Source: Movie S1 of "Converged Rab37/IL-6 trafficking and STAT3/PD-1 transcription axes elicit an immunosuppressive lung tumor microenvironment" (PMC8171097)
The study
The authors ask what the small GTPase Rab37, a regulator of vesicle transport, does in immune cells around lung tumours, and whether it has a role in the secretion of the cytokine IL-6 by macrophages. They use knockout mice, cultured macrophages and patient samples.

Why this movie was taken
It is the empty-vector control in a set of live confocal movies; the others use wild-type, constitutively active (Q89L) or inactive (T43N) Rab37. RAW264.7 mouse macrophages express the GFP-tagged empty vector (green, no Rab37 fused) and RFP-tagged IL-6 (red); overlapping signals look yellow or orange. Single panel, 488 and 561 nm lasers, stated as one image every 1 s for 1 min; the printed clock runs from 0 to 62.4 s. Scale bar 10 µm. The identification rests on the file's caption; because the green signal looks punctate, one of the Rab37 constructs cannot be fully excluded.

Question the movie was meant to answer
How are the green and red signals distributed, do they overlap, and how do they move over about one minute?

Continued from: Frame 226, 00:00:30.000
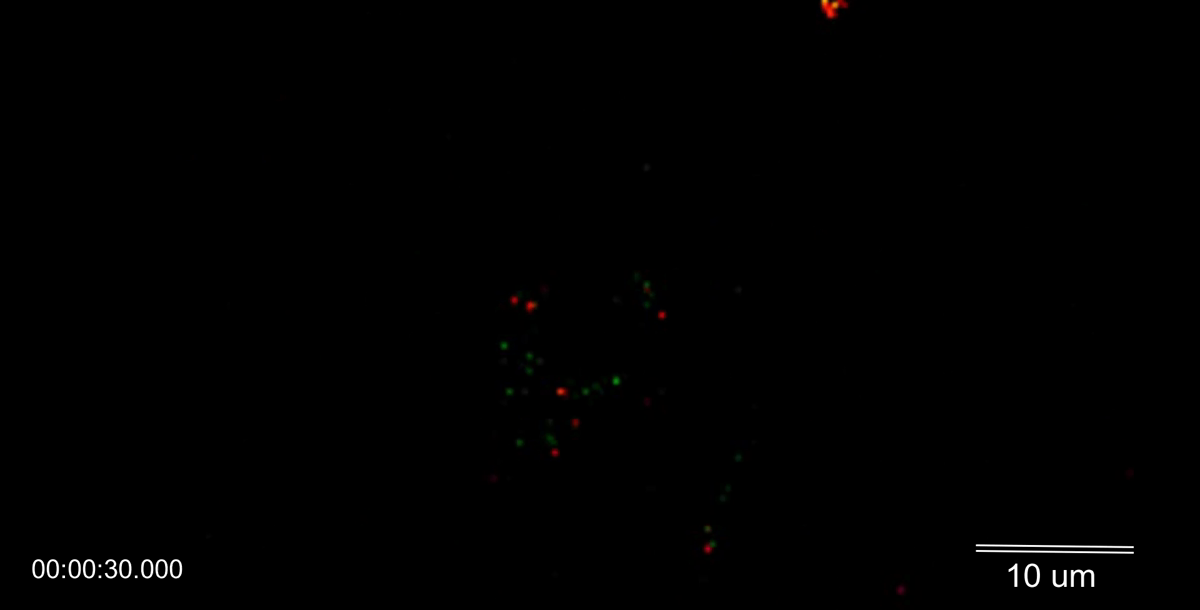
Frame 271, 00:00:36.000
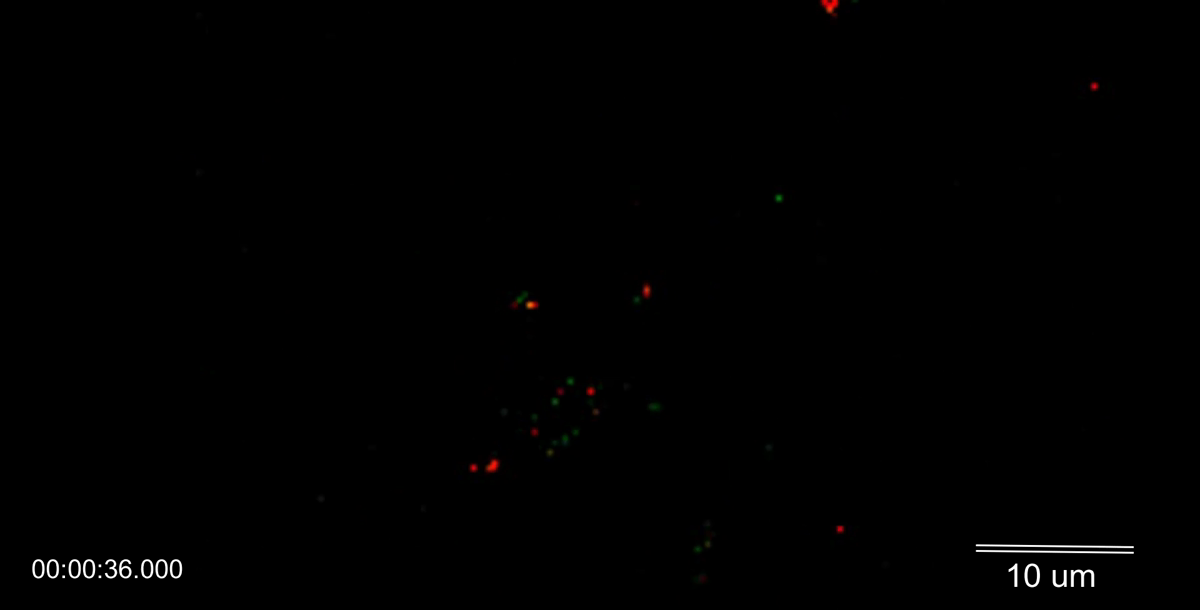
The macrophage regains IL-6 at the cluster's far margin, a site that also held IL-6 from about 9.6 to 20.4 s. IL-6 returns there at 31.2 s, moves about 0.4 µm by 36.0 s and brightens with little GFP, ending with a second IL-6 punctum about 1 µm away. Five successive images rule out a single brief detection, and the reuse of the place suits tethered compartments, so GFP overlap is not needed for IL-6 to stay put. Membrane rising into focus would also fit. I see neither outward movement nor release.

Elsewhere, sites are also reoccupied. The upper-flank IL-6 pair is gone by 32.4 s, then GFP and IL-6 return and a bright mixed spot forms at its former position. Across the nucleus, IL-6 settles at the former GFP site from 31.2 s, and GFP joins it and then mostly separates. Returning to fixed sites suggests anchored membranes passing through focus rather than traffic. The GFP row bordering the nucleus is largely replaced by 33.6 s.

The distant clump loses about half its IL-6 and most of its GFP by 32.4 s. The macrophage's IL-6 dips in that time but recovers by 36.0 s, while the clump's stays low, so the clump itself probably faded, moved or left the section.

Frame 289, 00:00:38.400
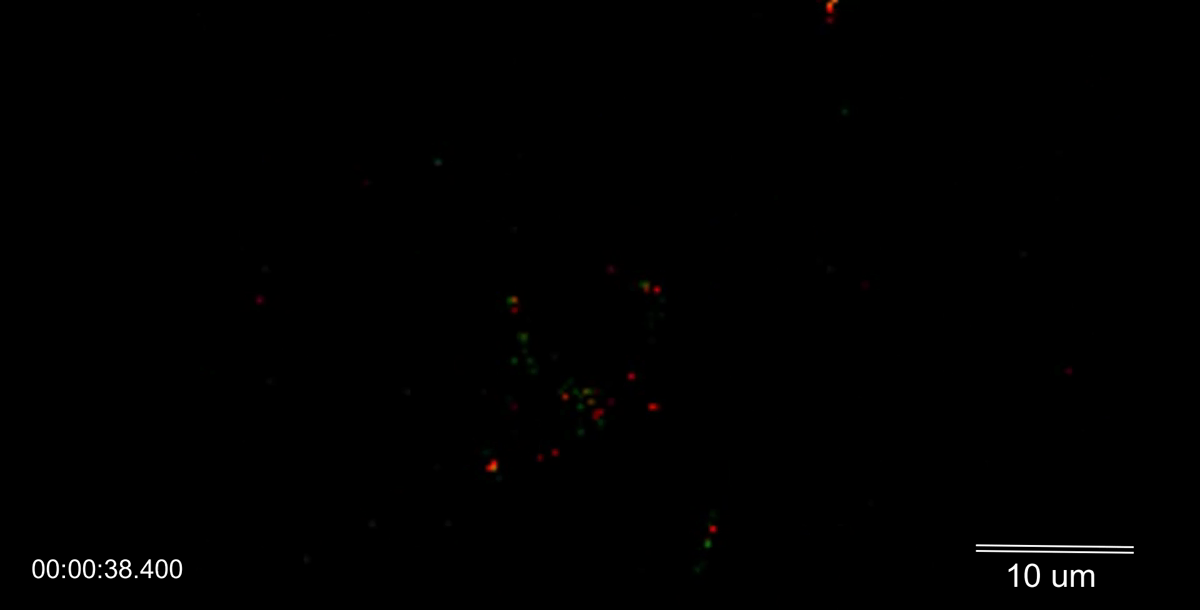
The macrophage's far-margin IL-6 site holds its place for a seventh second and now gains GFP. I therefore spoke too soon in calling it GFP-poor, though its long stay still began without overlap. Its IL-6 neighbour disappears by 38.4 s; I see no merging.

Elsewhere the labels trade places at fixed sites. On the cluster's side toward the outer line, at the place that held IL-6 and GFP until 27.6 s, GFP becomes mixed, then IL-6 alone, within about half a micrometre. At the margin facing away from the nucleus, a dim mixed spot separates into adjacent labels and leaves IL-6. In the outer line, a mixed spot gives way to GFP there and IL-6 about 0.7 µm away. Adjacent compartments shifting past each other fit best; cargo handover is possible but unproven.

From 37.2 s, GFP puncta increasingly line the presumed nucleus between upper flank and cluster, suggesting perinuclear membranes entering the section. Two distant IL-6 puncta and one distant GFP punctum vanish together by 38.4 s, after showing unchanged brightness at 36.0 and 37.2 s only. They look like a single shared moment of detection, so their joint loss shows neither refocusing nor secretion.

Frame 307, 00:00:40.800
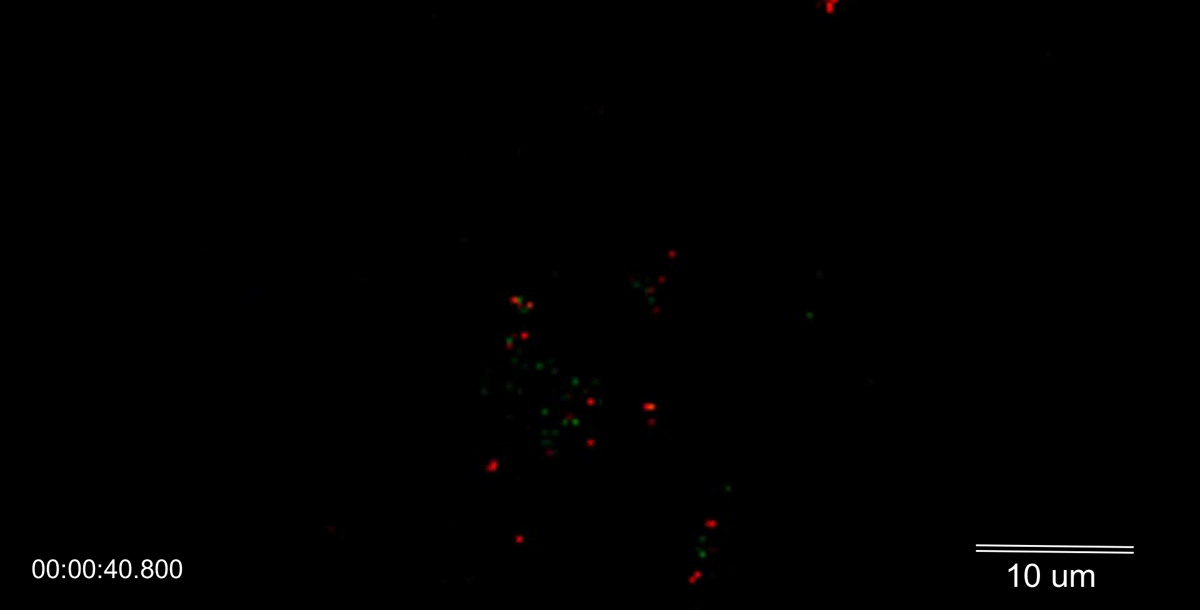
The macrophage holds its far-margin IL-6 compartment in place for almost 10 s in all, but its GFP is largely gone by 39.6 s, so that overlap was brief while the IL-6 stayed anchored. On the cluster's side toward the outer line the reverse happens: IL-6 gains some GFP in place by 40.8 s, while a dimmer IL-6 neighbour stays beside it. A central mixed spot becomes IL-6 alone. Tethered compartments with passing neighbours still fit best.

Total IL-6 signal rises by about a quarter while total GFP hardly changes, so more IL-6 is being detected without a matching gain in GFP; a focus shift common to both labels would not do this simply. Dim GFP puncta spread through the cluster by 39.6 s and largely persist. Beyond the cluster, IL-6 appears about 5 µm from the nearest earlier IL-6 punctum and is unchanged one step later. Covering that in 1.2 s would need over 4 µm/s, and vesicle runs above 3 µm/s are rare in HeLa cells [PMC7710357], so a separate vesicle entering focus is likelier.

Across the presumed nucleus, IL-6 flanks GFP until 39.6 s, then most of that signal dims. A distant IL-6 punctum also goes, after two images only. The distant clump loses its little remaining GFP.

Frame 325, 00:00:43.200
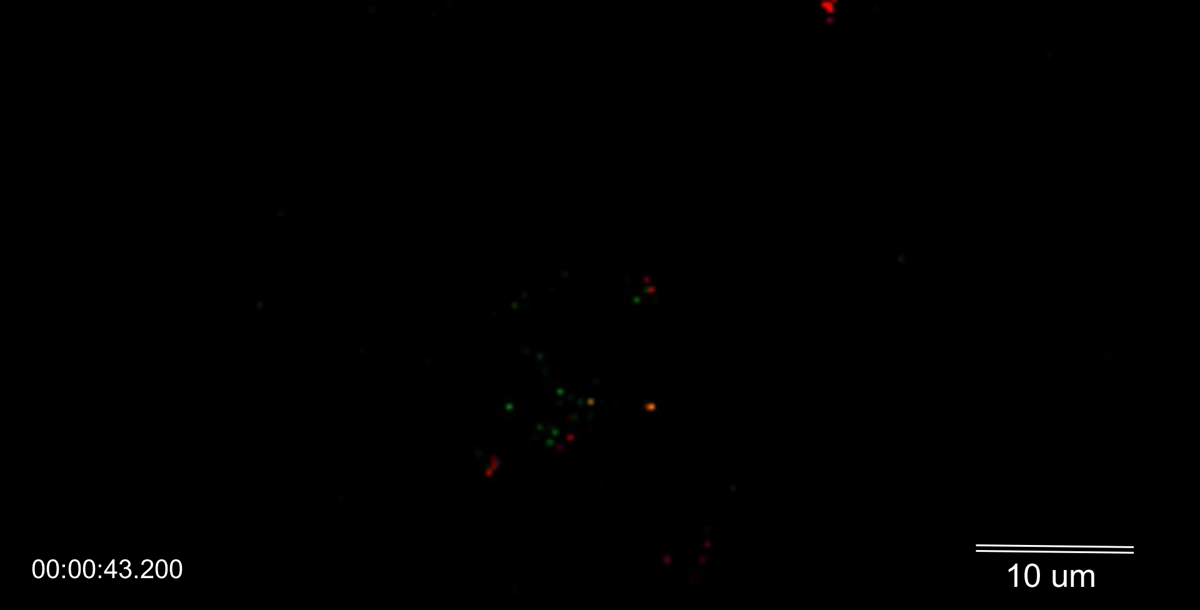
The macrophage loses about half its visible IL-6 signal between 40.8 and 43.2 s, and IL-6 puncta fall from about 19 to 11, while total GFP drops by only about a quarter. A common focus drift alone would not predict such unequal losses, but nothing here shows secretion: the losses are spread over the upper flank, the outer line and the far margin, with no outward runs.

Two IL-6 compartments stay in place against this trend and share more signal with GFP. The spot on the side toward the outer line remains double-labelled and its share of GFP rises, although its dim IL-6 neighbour is gone by 42.0 s. The central spot, IL-6 alone until 42.0 s, regains GFP at the same position. Recurrent overlap at fixed sites suits anchored compartments with GFP-bearing membrane close by, or one shared compartment whose two signals fluctuate. It does not show cargo loading.

The far-margin IL-6 site, held for 12 s, dims by half and elongates into two touching parts, through tubulation, fission or a neighbour arriving. At the cluster's lower edge, IL-6 vanishes as a similar punctum appears about 1.3 µm away; that matches motor speed, but replacement is equally possible. On the upper flank, the double-labelled sites lose most of their IL-6 by 42.0 s while GFP remains.

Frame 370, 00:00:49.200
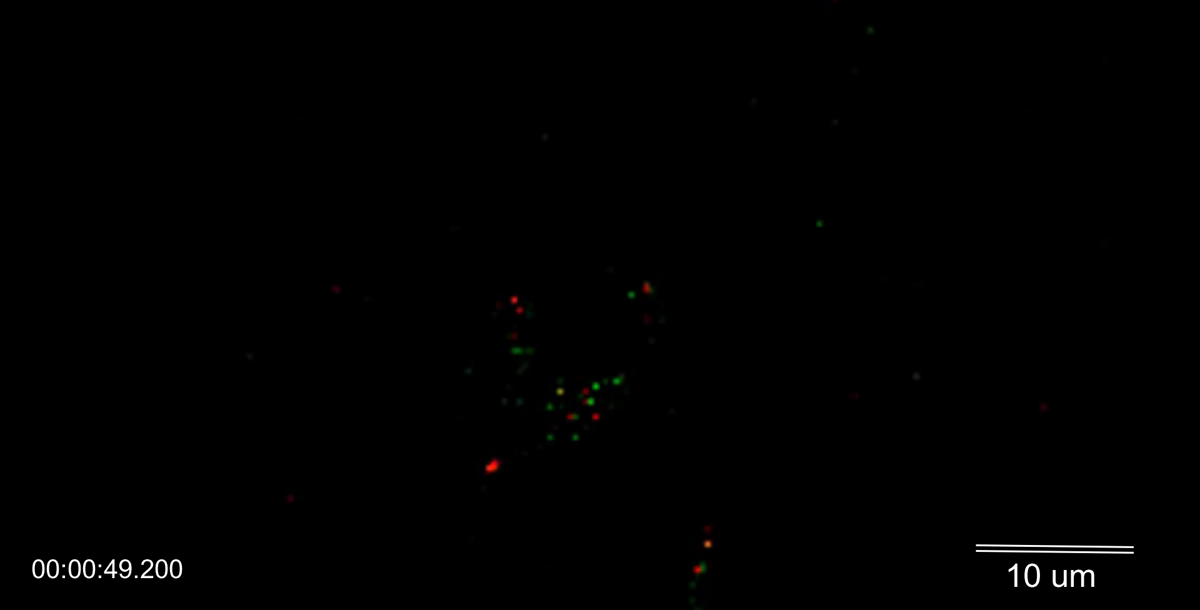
The macrophage keeps its far-margin IL-6 compartment in place for 18 s, and the two-part shape seen at 43.2 s draws back into one brighter spot by 46.8 s. That argues against completed fission; touching neighbours or one membrane changing shape would fit.

GFP largely leaves the spot on the side toward the outer line by 45.6 s, while its IL-6 holds still until 48.0 s, about 10 s in all, and then vanishes. Loss of the labels at different times favours separable neighbours over a shared carrier, though unequal fading or detection could do the same. At the cluster's side toward the presumed nucleus, IL-6 gives way to GFP in place. Within the cluster, a mixed spot forms where GFP sat.

The outer line brightens into IL-6 puncta that stay put from 45.6 s over several images, so brief detection does not explain them, and one gains GFP by 49.2 s. IL-6 also returns to the upper flank, so its earlier loss was not secretion. Totals of both labels recover to nearly double their 43.2 s level by 49.2 s, as GFP puncta rise from 6 to about 18 after 46.8 s; more of the compartment may be in the section. The last visible part of the distant clump is nearly gone by 48.0 s, a step before the side spot's IL-6, so these losses are not synchronous.

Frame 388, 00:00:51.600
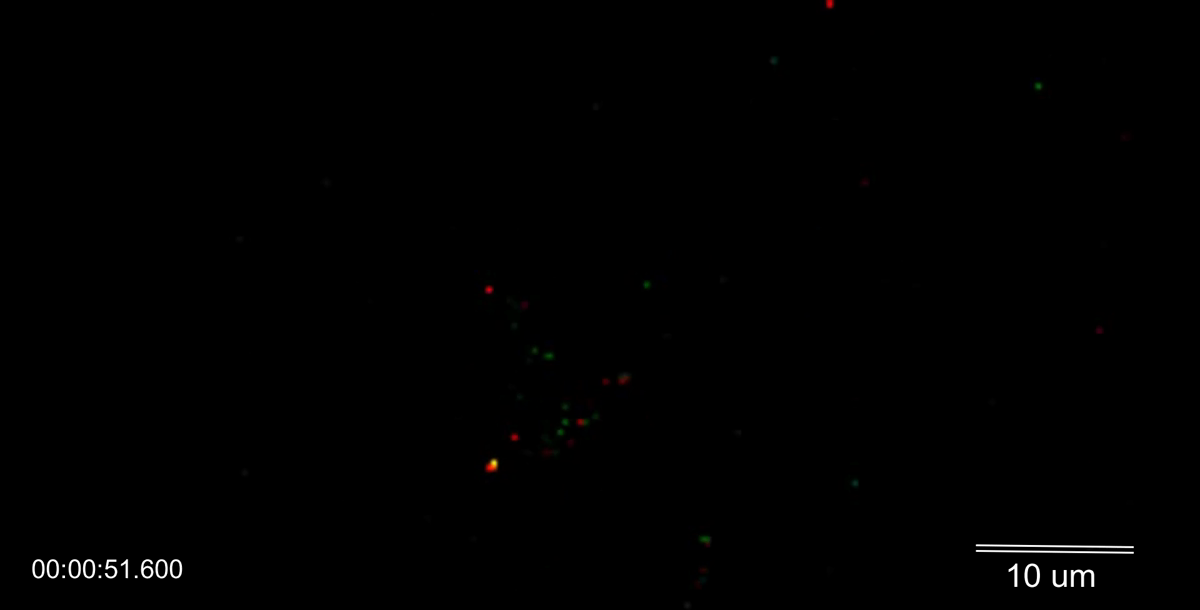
The macrophage's far-margin IL-6 compartment, in place for about 20 s, acquires its strongest GFP signal yet by 50.4 s. By 51.6 s the overlap is concentrated on its side toward the cluster, with mainly IL-6 on the other. This uneven composition favours two touching compartments, or subdomains of one membrane, over the single uniform carrier its compact shape suggested. Either could be a tethered endosome; I see no separation or release.

On the upper flank, IL-6 appears about 1.7 µm outward by 50.4 s while the earlier pair is still visible, and the pair fades as the new punctum stays unchanged. Because successive images seem to share signal, the two could appear together even if one member of the pair had hopped outward, at roughly 1.4 µm/s. Arrival of a separate vesicle from another plane fits equally well. IL-6 between the cluster and the far-margin site likewise appears and is unchanged one step later.

Elsewhere the labels alternate: across the presumed nucleus IL-6 gives way to GFP, the outer line's mixed spot becomes mostly GFP, and the GFP row bordering the presumed nucleus is replaced by IL-6. Total signal of both labels falls by over a third. Such exchange fits neighbours crossing focus or flickering in detection better than secretion.

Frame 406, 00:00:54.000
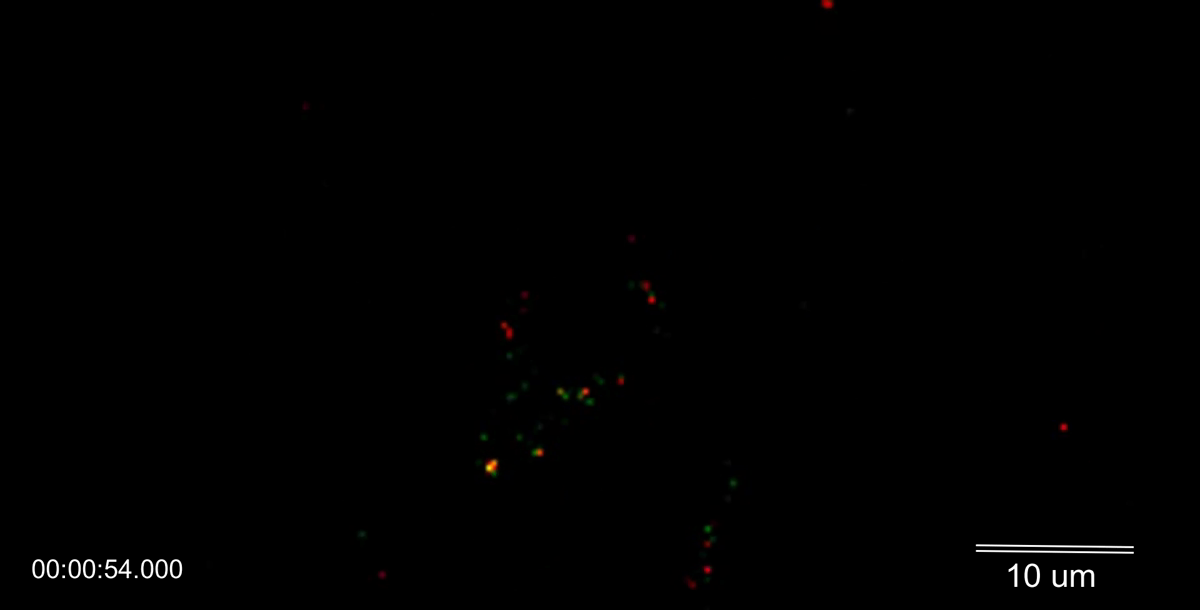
The macrophage's far-margin IL-6 compartment, anchored for about 23 s, keeps its position while GFP overlap spreads across it by 52.8 s, then becomes strongest on the side away from the cluster by 54.0 s. This reversal argues against the fixed GFP-rich subdomain I allowed at 51.6 s. GFP-bearing neighbours shifting around tethered IL-6 membrane fit, with small GFP puncta visible at its edges, yet the site as a whole has been double-labelled continuously since 50.4 s.

On the upper flank, the outward IL-6 punctum is lost as another appears about 2.5 µm away, beside GFP, and then brightens in place into a pair. A motor-driven hop is possible, but replacement is as likely. At the cluster's lower edge, dim IL-6 brightens near where it sat and becomes mixed with GFP.

By 54.0 s IL-6 also returns across the presumed nucleus, strengthens in the outer line and appears far away, as distant GFP vanishes. Total IL-6 nearly doubles in this one step, while total GFP rises only about a tenth. A changed optical section should affect both labels where they lie together, so a rise in IL-6 detection is at least as likely, and neither amounts to coordinated trafficking.

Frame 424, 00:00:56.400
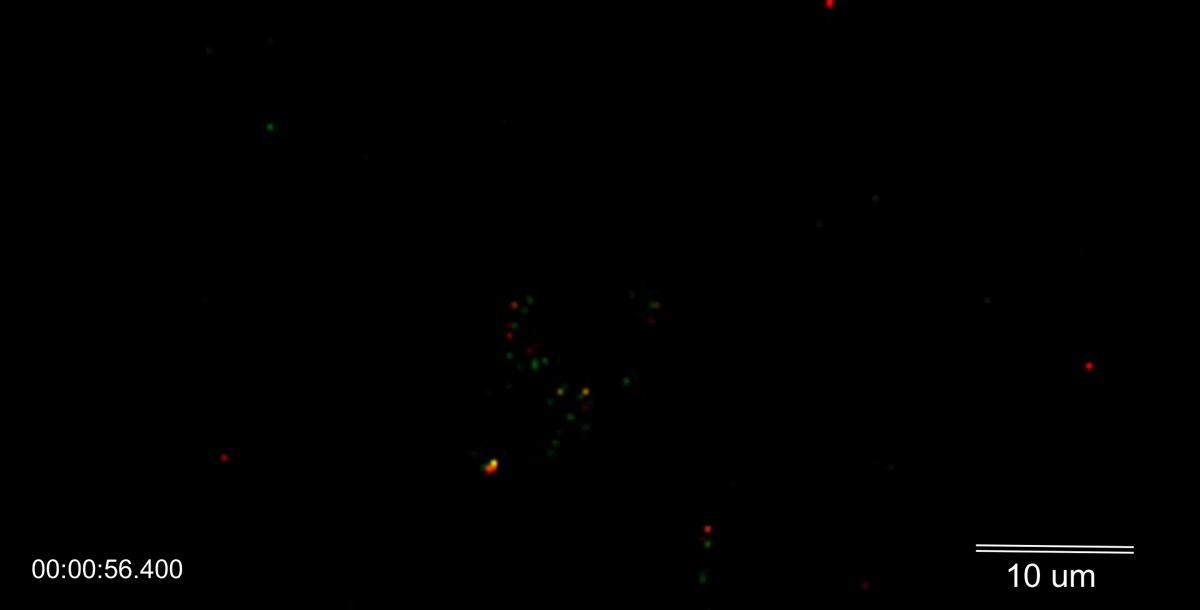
The macrophage's far-margin IL-6 compartment, anchored for about 25 s, returns to its 51.6 s arrangement: by 55.2 s GFP overlap concentrates on its side toward the cluster, with mainly IL-6 opposite, and this largely holds to 56.4 s. I therefore dismissed subdomains too readily at 54.0 s. The site has now carried both labels for 6 s, so two touching compartments that stay together, or one membrane with fluctuating signals, fit as well as passing neighbours.

Within the cluster, two spots about 1.6 µm apart keep their positions as both end more GFP-rich, consistent with tethered membrane. In the outer line, GFP and IL-6 exchange places between sites about 1 µm apart, passing through a mixed stage at one. Neighbours sliding past each other could do this, as could replacement.

The IL-6 gain of 54.0 s proves brief: total IL-6 stays high at 55.2 s and falls by two-fifths at 56.4 s, as IL-6 dims across the presumed nucleus and the mixed spot at the cluster's lower edge is lost. Two images are what one moment of raised detection would give. Far away, a second IL-6 punctum appears about 4 µm from the first and overlaps it for one image. Shared signal would produce that overlap even for one moving carrier, but about 3.5 µm/s would be unusually fast, so two vesicles are likelier.

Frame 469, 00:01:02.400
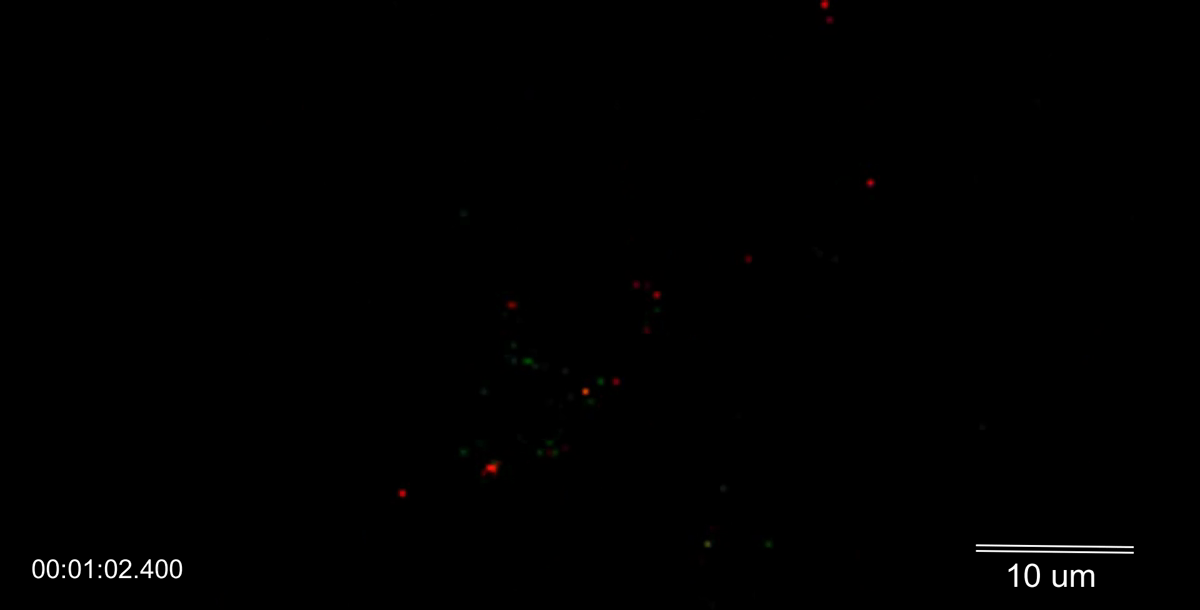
The macrophage's far-margin IL-6 compartment stays anchored to the end, about 31 s in all. Its GFP overlap moves to the side away from the cluster by 57.6 s, weakens by 60.0 s and is almost lost by 61.2 s, having lasted about 10 s since 50.4 s. So long an overlap allows a shared compartment, though the shifting side and later loss of GFP alone also fit changeable neighbours. The central spot has kept both labels in place since 54.0 s, over 8 s, second only to these ten seconds and the 11 s seen early at the margin facing away from the nucleus. A shared compartment is plausible there, perhaps endolysosomal, but the shifting ratio also allows unresolved neighbours.

Across the presumed nucleus, GFP brightens by 60.0 s, IL-6 appears beside it, then GFP fades, again looking like exchange between neighbours. A bright IL-6 punctum appears about 6 µm beyond the far-margin site in the last step, too far for typical motor transport, so entry into focus or a brief detection is likelier.

Over the minute I see recurrent, mostly reversible overlap with a few sites lasting near 10 s, but no trackable outward run or secretion. If this is empty vector, that is the baseline without added Rab37.

